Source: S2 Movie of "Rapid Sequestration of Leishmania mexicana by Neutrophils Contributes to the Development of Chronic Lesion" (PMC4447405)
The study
The authors inject L. mexicana parasites into the ear skin of mice with or without neutrophils, and test what early neutrophils do to other immune cells and to the course of disease.

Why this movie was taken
It shows the neutrophil-depleted condition; S1 Movie is the control-antibody counterpart. A LyzM-GFP/CD11c-YFP mouse was given the neutrophil-depleting antibody 1A8 and injected in the ear dermis with one million DsRed parasites. The anaesthetised mouse was imaged 24 h later by intravital 2-photon microscopy. Red is parasites (DsRed). Blue is most likely LyzM-GFP (used here for neutrophils, but other myeloid cells can carry it) and green CD11c-YFP (dendritic cells); the caption does not give the display colours. Single panel, 29 frames, clock 0 to 28 min, so about 1 min apart. The caption gives the scale bar as 20 µm, but similar stills in the paper use 50 µm, so size is uncertain.

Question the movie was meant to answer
Where are dendritic cells relative to the parasites, and how do they behave there, when neutrophils have been depleted?

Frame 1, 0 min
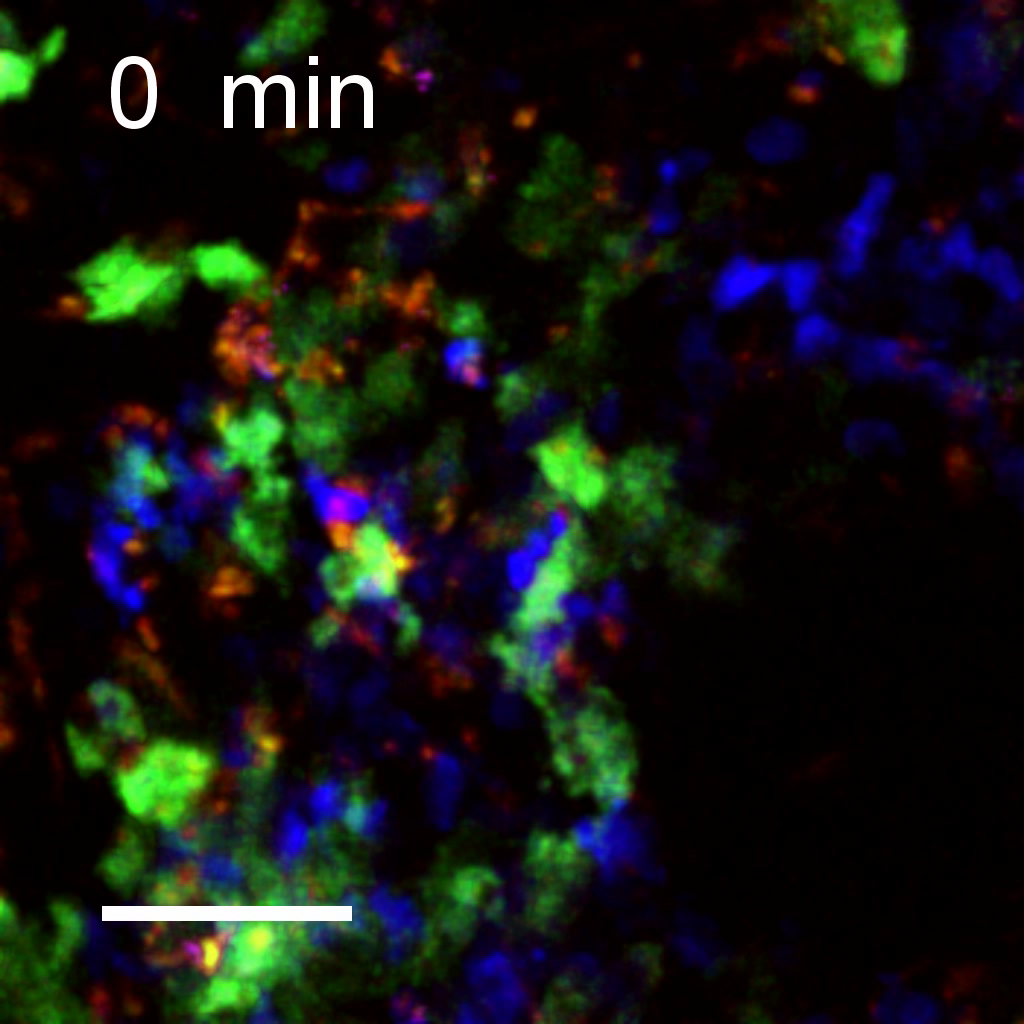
Ear dermis one day after a *Leishmania mexicana* injection holds three players: DsRed parasites, which must enter phagocytes to survive as amastigotes; CD11c-YFP cells, mainly dendritic cells, which sample antigen and can carry it to the draining node to prime T cells; and LyzM-GFP myeloid cells. In other *Leishmania* infections, neutrophils swarm to the injection site within hours and take up many of the parasites, which can alter what dendritic cells later meet. Here 1A8 was given to remove them, so the movie asks how dendritic cells position themselves and behave without that early barrier or partner.

At the start, CD11c-YFP cells are already gathered among the parasites, many in irregular, touching clusters, while the neighbouring dermis is nearly empty of both. DsRed abuts or overlaps several of them, most clearly in the central cluster, suggesting contact or uptake, though cells stacked in depth could look the same. LyzM-GFP cells persist, and one beside that cluster overlaps DsRed. They may be neutrophils that escaped depletion, or monocytes and macrophages, which 1A8 should largely spare. Some cells seem to carry both reporters, perhaps monocyte-derived dendritic cells. Thin DsRed-channel strands may be tissue autofluorescence. Whether the dendritic cells are arriving, patrolling or settled cannot be judged yet.

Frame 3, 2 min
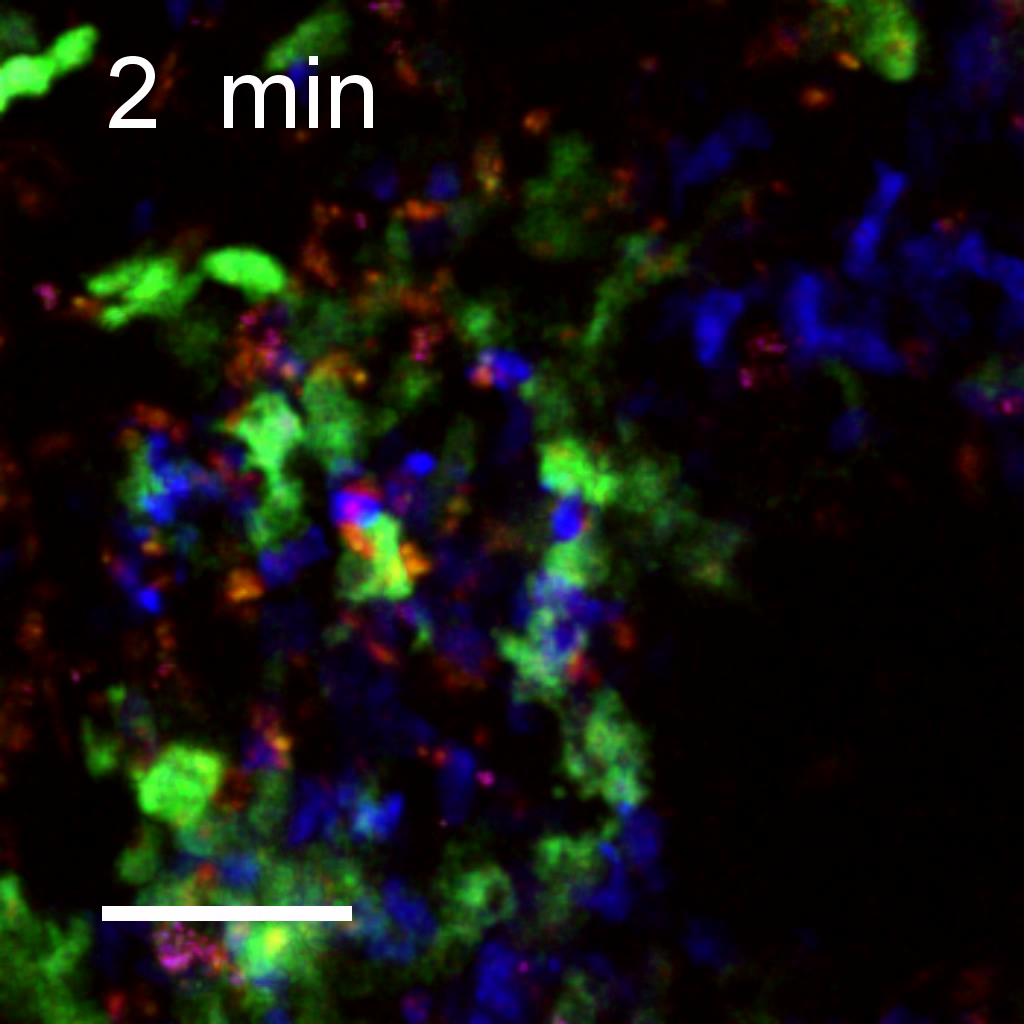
Over these two minutes the CD11c-YFP cells hold their places among the parasites and mostly rework their edges, while the LyzM-GFP cells move and change shape faster. The whole tissue drifts slightly, so motion counts only against neighbours. The central CD11c-YFP cell keeps its DsRed patches on the same sides, which favours lasting contact or uptake over a chance crossing. At the border of the infiltrate, one bright dendritic cell smooths into an oval and its partner splits into finger-like lobes, suggesting actin-driven probing without travel.

The LyzM-GFP cell touching the central cluster draws in its tail and rounds up, still overlapping DsRed. Another swings from one side of a DsRed body to the other, either crawling around a parasite or shifting with one inside. In the parasite-poor dermis, two touching LyzM-GFP cells separate. Such speed is typical of neutrophils but also of recruited monocytes, so it does not identify them.

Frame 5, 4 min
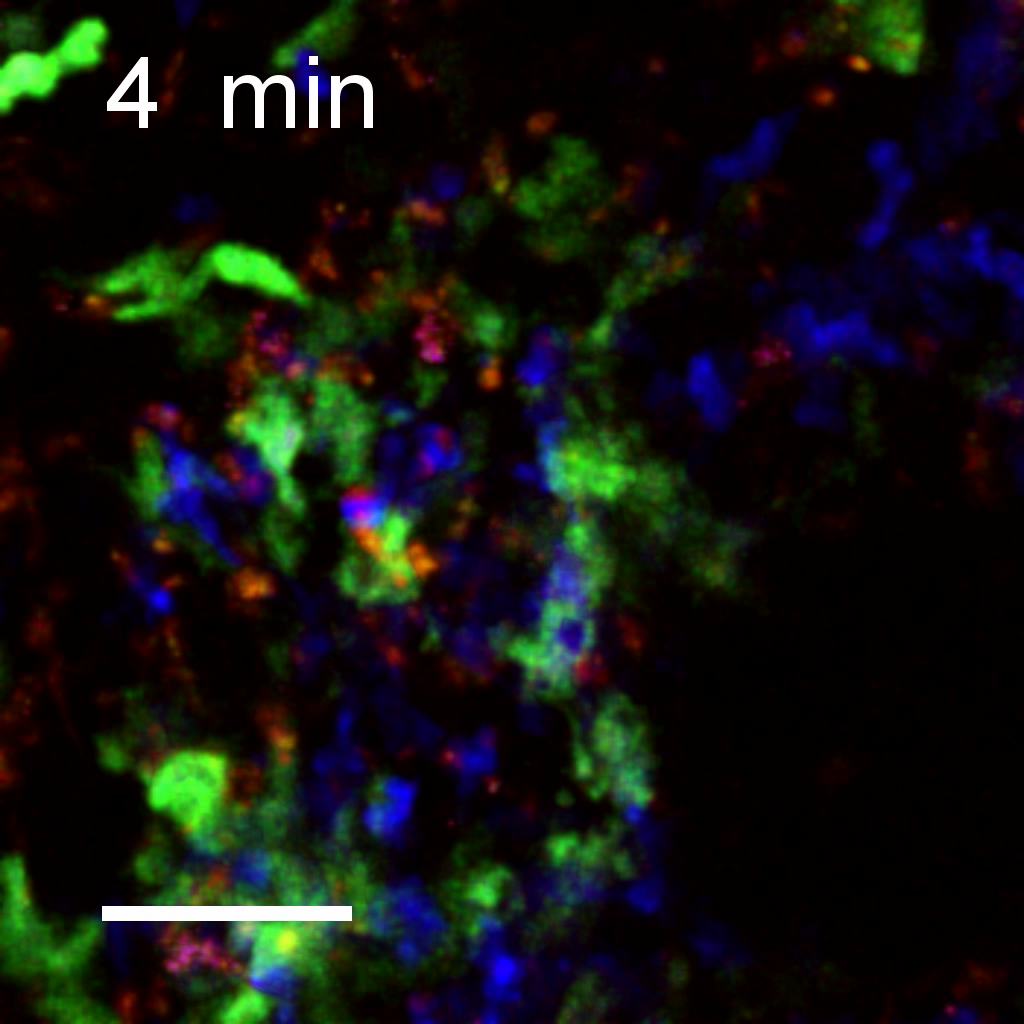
The two cell types now separate more clearly by behaviour: CD11c-YFP cells stay on their parasites while LyzM-GFP cells pass among them. The central dendritic cell keeps its DsRed patches and its LyzM-GFP neighbour, strengthening the case for lasting contact. At the infiltrate border, the cell that had rounded into an oval extends a tapered process while its body stays put, so its changes are probably reversible probing rather than departure.

The LyzM-GFP cell beside a DsRed body above the centre appears to move off without it, favouring crawling past a parasite over carrying one inside. Nearby, a compact LyzM-GFP cell stretches, then spreads around DsRed spots, perhaps starting to engulf them. Another, wedged between two CD11c-YFP cells, thins and disappears from the gap, either squeezing out or leaving focus. A round LyzM-GFP body persists within a CD11c-YFP outline just below; engulfment and stacking in depth both remain possible.

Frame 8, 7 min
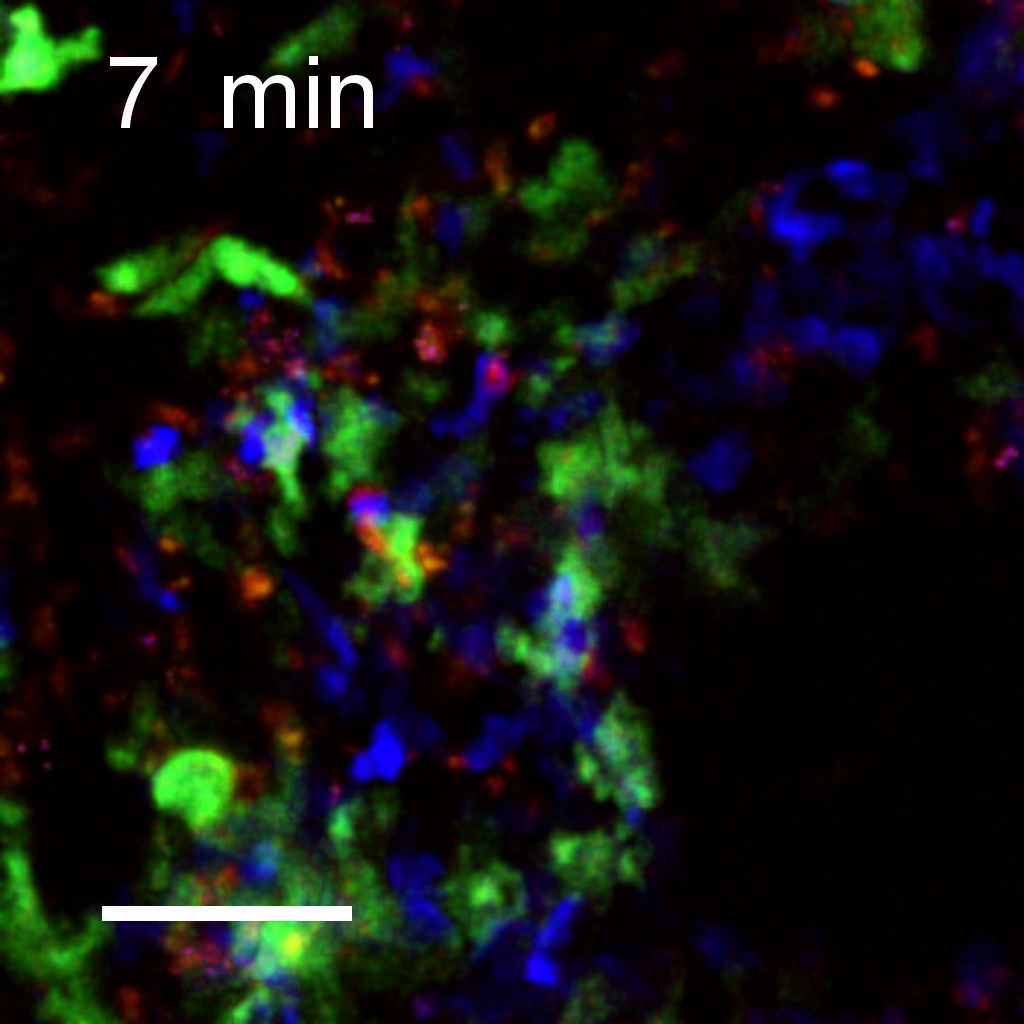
The dendritic cells stay anchored while LyzM-GFP cells keep crawling around them, now making and breaking contacts within a minute or two. One stretched LyzM-GFP cell on the edge of the cluster pulls in its long tail and rounds up next to DsRed, uncovering a stationary CD11c-YFP cell. Beside it, LyzM-GFP signal appears on both flanks of another CD11c-YFP cell, either two cells docking or one wrapping around it. Below the centre, a LyzM-GFP cell elongates and then gathers itself about a cell length away, typical of amoeboid crawling.

The central dendritic cell still holds its DsRed and LyzM-GFP partners, so this contact is clearly steadier than those around it. The LyzM-GFP cell that had spread around DsRed spots keeps them for about two minutes while shifting sideways, which fits uptake or adhesion. At 7 min a stretched LyzM-GFP cell, probably the same one, covers the stationary DsRed body that another had abandoned, so different phagocytes can probably inspect the same parasite site in turn. At the infiltrate border, the dendritic cell's fingers thicken into blunt lobes, again probing without travel.

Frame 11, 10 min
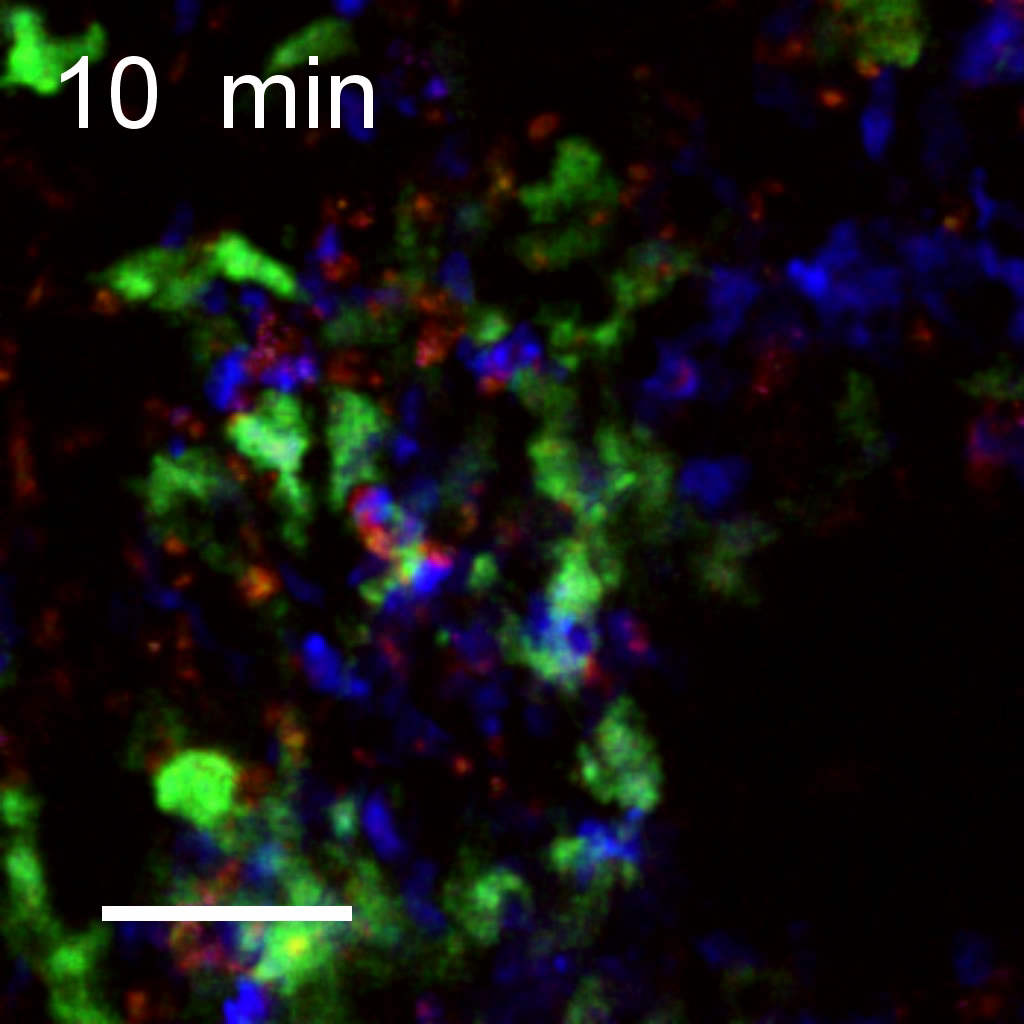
LyzM-GFP cells are converging on parasite-dendritic cell contacts, while the CD11c-YFP cells stay put. In the upper cluster, the rounded LyzM-GFP cell crawls to a DsRed patch within about a minute, then stops there. The LyzM-GFP signal flanking the adjacent dendritic cell clears, so that was a brief contact rather than stable wrapping. Near the top centre, the stretched LyzM-GFP cell draws in its tail over the DsRed body it had reached three minutes earlier. The brightest DsRed now lies at its lower margin, with a fainter part under it, so contact or partial wrapping fits better than complete uptake.

At the lower edge, another probably elongates and crawls onto a dendritic cell, covering about half a scale bar in three minutes. The cell sizes fit a 50 µm bar better than 20 µm, which would make this roughly 8 µm/min, typical amoeboid speed.

The central dendritic cell keeps its DsRed and first neighbour, but a second LyzM-GFP body arrives in the last minute as its bright YFP area roughly halves. It may be retracting or partly covered; killing cannot be inferred.

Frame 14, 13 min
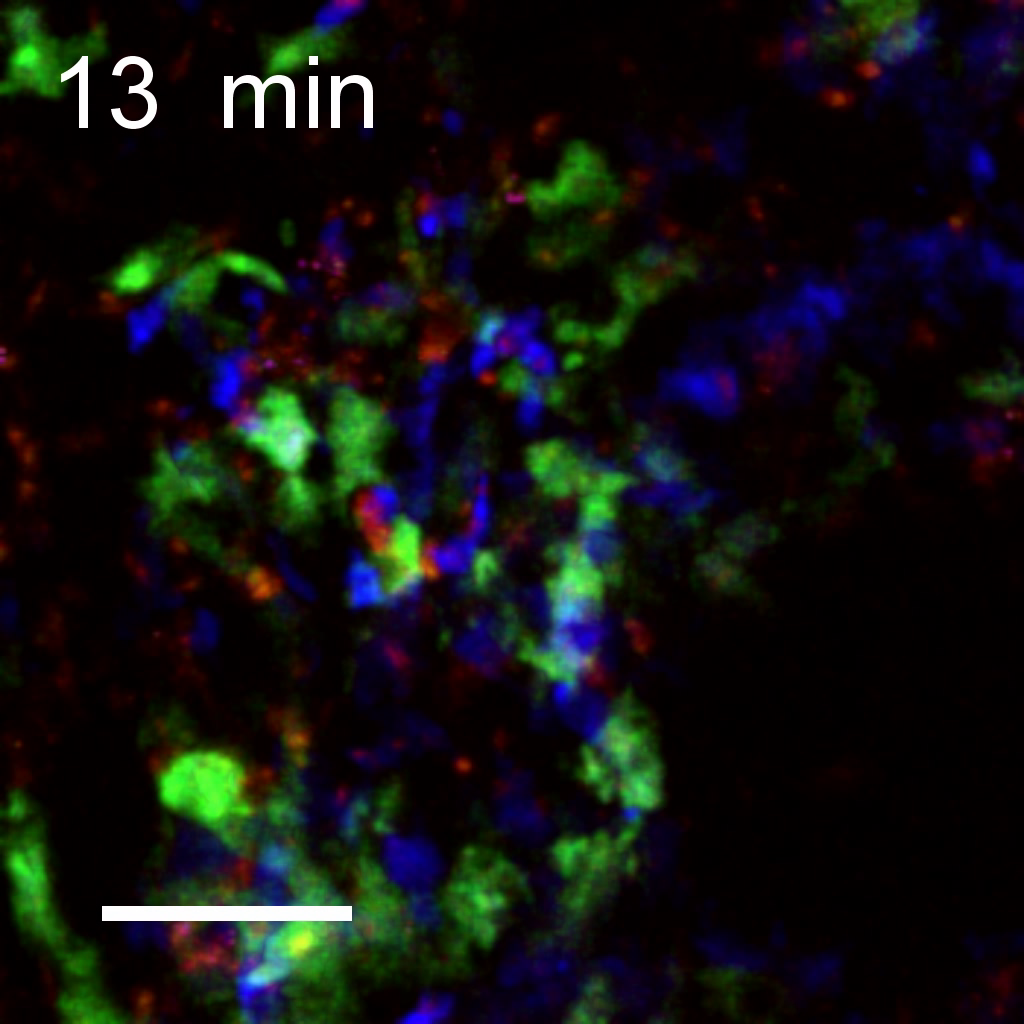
LyzM-GFP cells keep exchanging partners around a stable core of parasites and dendritic cells, so individual visits are brief but the contact site stays occupied. A LyzM-GFP cell below the central CD11c-YFP cell gathers itself, crawls up within about two minutes, then docks and rounds up. The second visitor from the last interval backs off to the far side of a DsRed patch and stretches a thin arm away, with DsRed along it. The dendritic cell's bright YFP area meanwhile regains about half of what it had lost, so much of the earlier shrinkage was reversible, probably covering or brief retraction rather than damage.

Two LyzM-GFP contacts with parasites now differ. Near the top centre, LyzM-GFP lobes still curl around faint DsRed, but the brightest DsRed spot emerges at their edge and lies uncovered by 13 min, so that parasite signal was probably touched or partly wrapped and then released. Right of it, another LyzM-GFP cell shifts sideways while keeping DsRed, which moves from its middle to its leading end. That one is the better candidate for carriage, though surface attachment would look similar.

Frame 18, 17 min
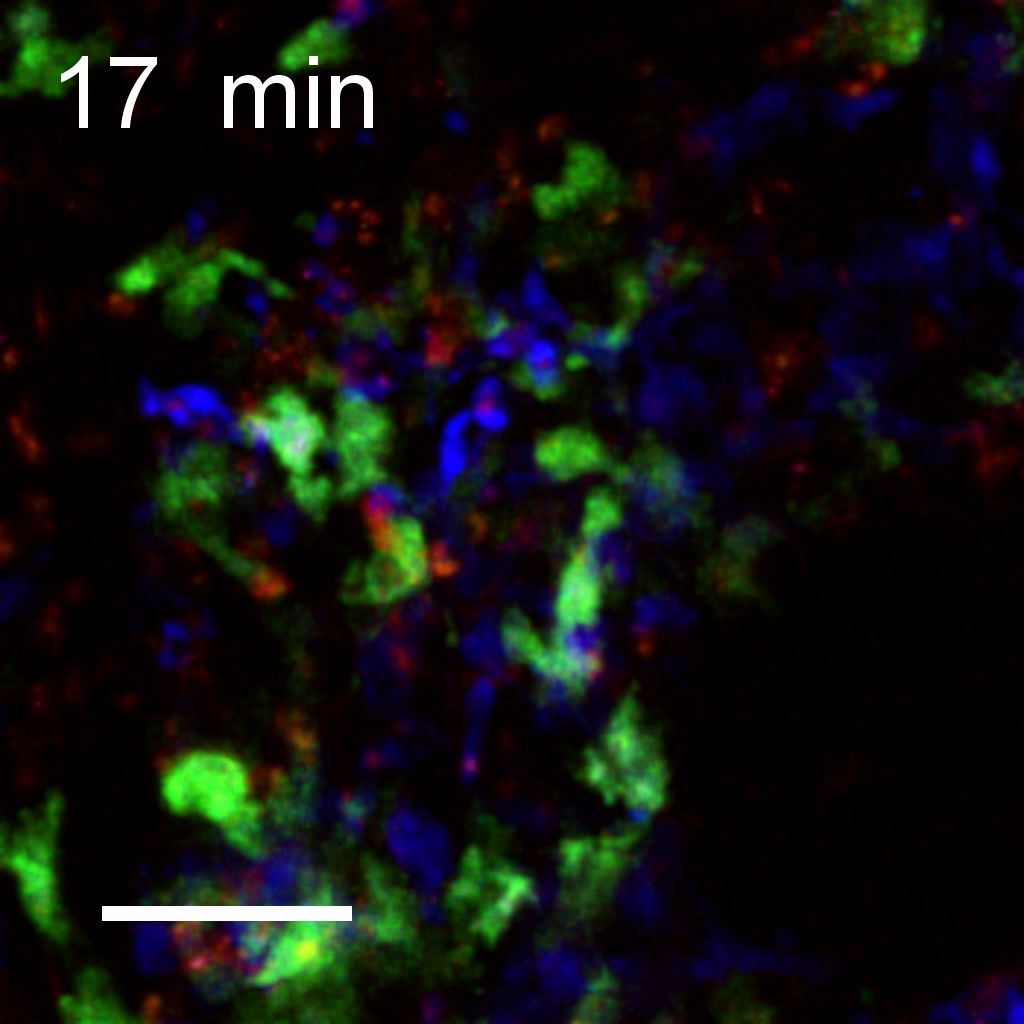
The visiting LyzM-GFP cells leave the central contact site, while the dendritic cell and its DsRed stay, so that partnership does not depend on them. The cell docked beneath flattens into a crescent along the dendritic cell's underside within a minute, then disappears; the dendritic cell spreads a broad lobe there, consistent with protrusion or uncovering. The visitor opposite gathers itself, then crawls away as a stretched cell. The DsRed patch it touched remains behind, which weakens carriage of that patch, though its leading end now overlaps other DsRed.

In the upper left, two LyzM-GFP cells meet, form a chain reaching a dendritic cell, then draw partly back, with DsRed spots overlapping them. Local attractants could guide such convergence, but it is too small to call swarming. Farther down, a LyzM-GFP cell extends a thin process to a stationary DsRed spot, probably probing it. The suspected carrier right of centre fades into diffuse signal, so its fate is unknown.

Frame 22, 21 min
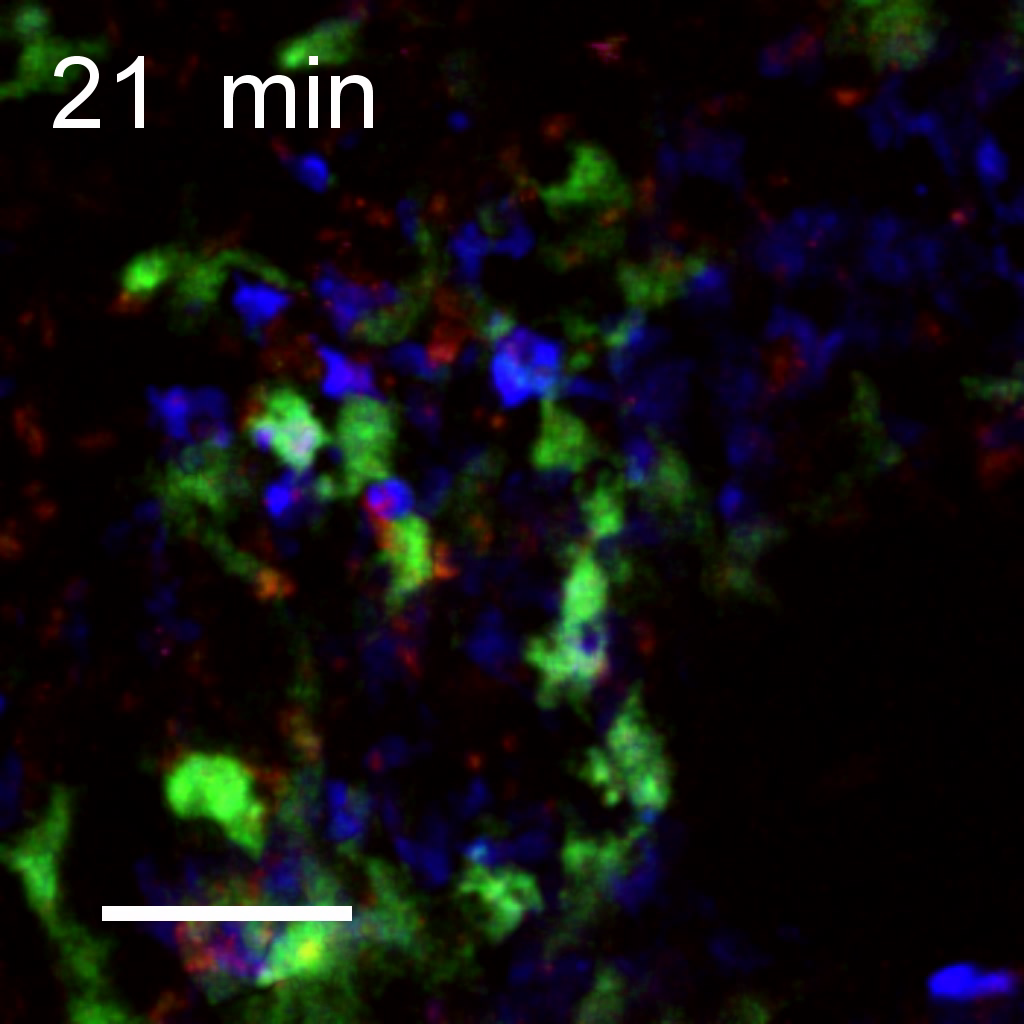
LyzM-GFP cells reload the dendritic cell contacts they had just left, so traffic here is continual exchange rather than a one-way exit. The stretched visitor crawls on from the central dendritic cell to the lobed LyzM-GFP group near the top centre. The DsRed it overlapped is uncovered again by 20 to 21 min, which argues against carriage. That group meanwhile gathers into one compact body, either a rounded cell or several packed together, and a neighbouring CD11c-YFP cell reshapes into a point touching it. Another LyzM-GFP cell probably crawls the opposite way, at about 10 µm/min on a 50 µm bar, and docks on a stationary dendritic cell. A further one emerges beneath the upper-left dendritic cell's process.

The dendritic cells probe in place. The large bright one farther down pushes out a blunt lobe, lengthening by about a tenth while its body stays put. The central dendritic cell keeps both DsRed patches, while its long-standing LyzM-GFP neighbour becomes rounder and brighter. Its own broad lobe withdraws with no LyzM-GFP covering it, favouring true protrusion and retraction over the earlier uncovering. Farther down, the thin LyzM-GFP process vanishes within a minute but its DsRed spot remains, consistent with probing without uptake.

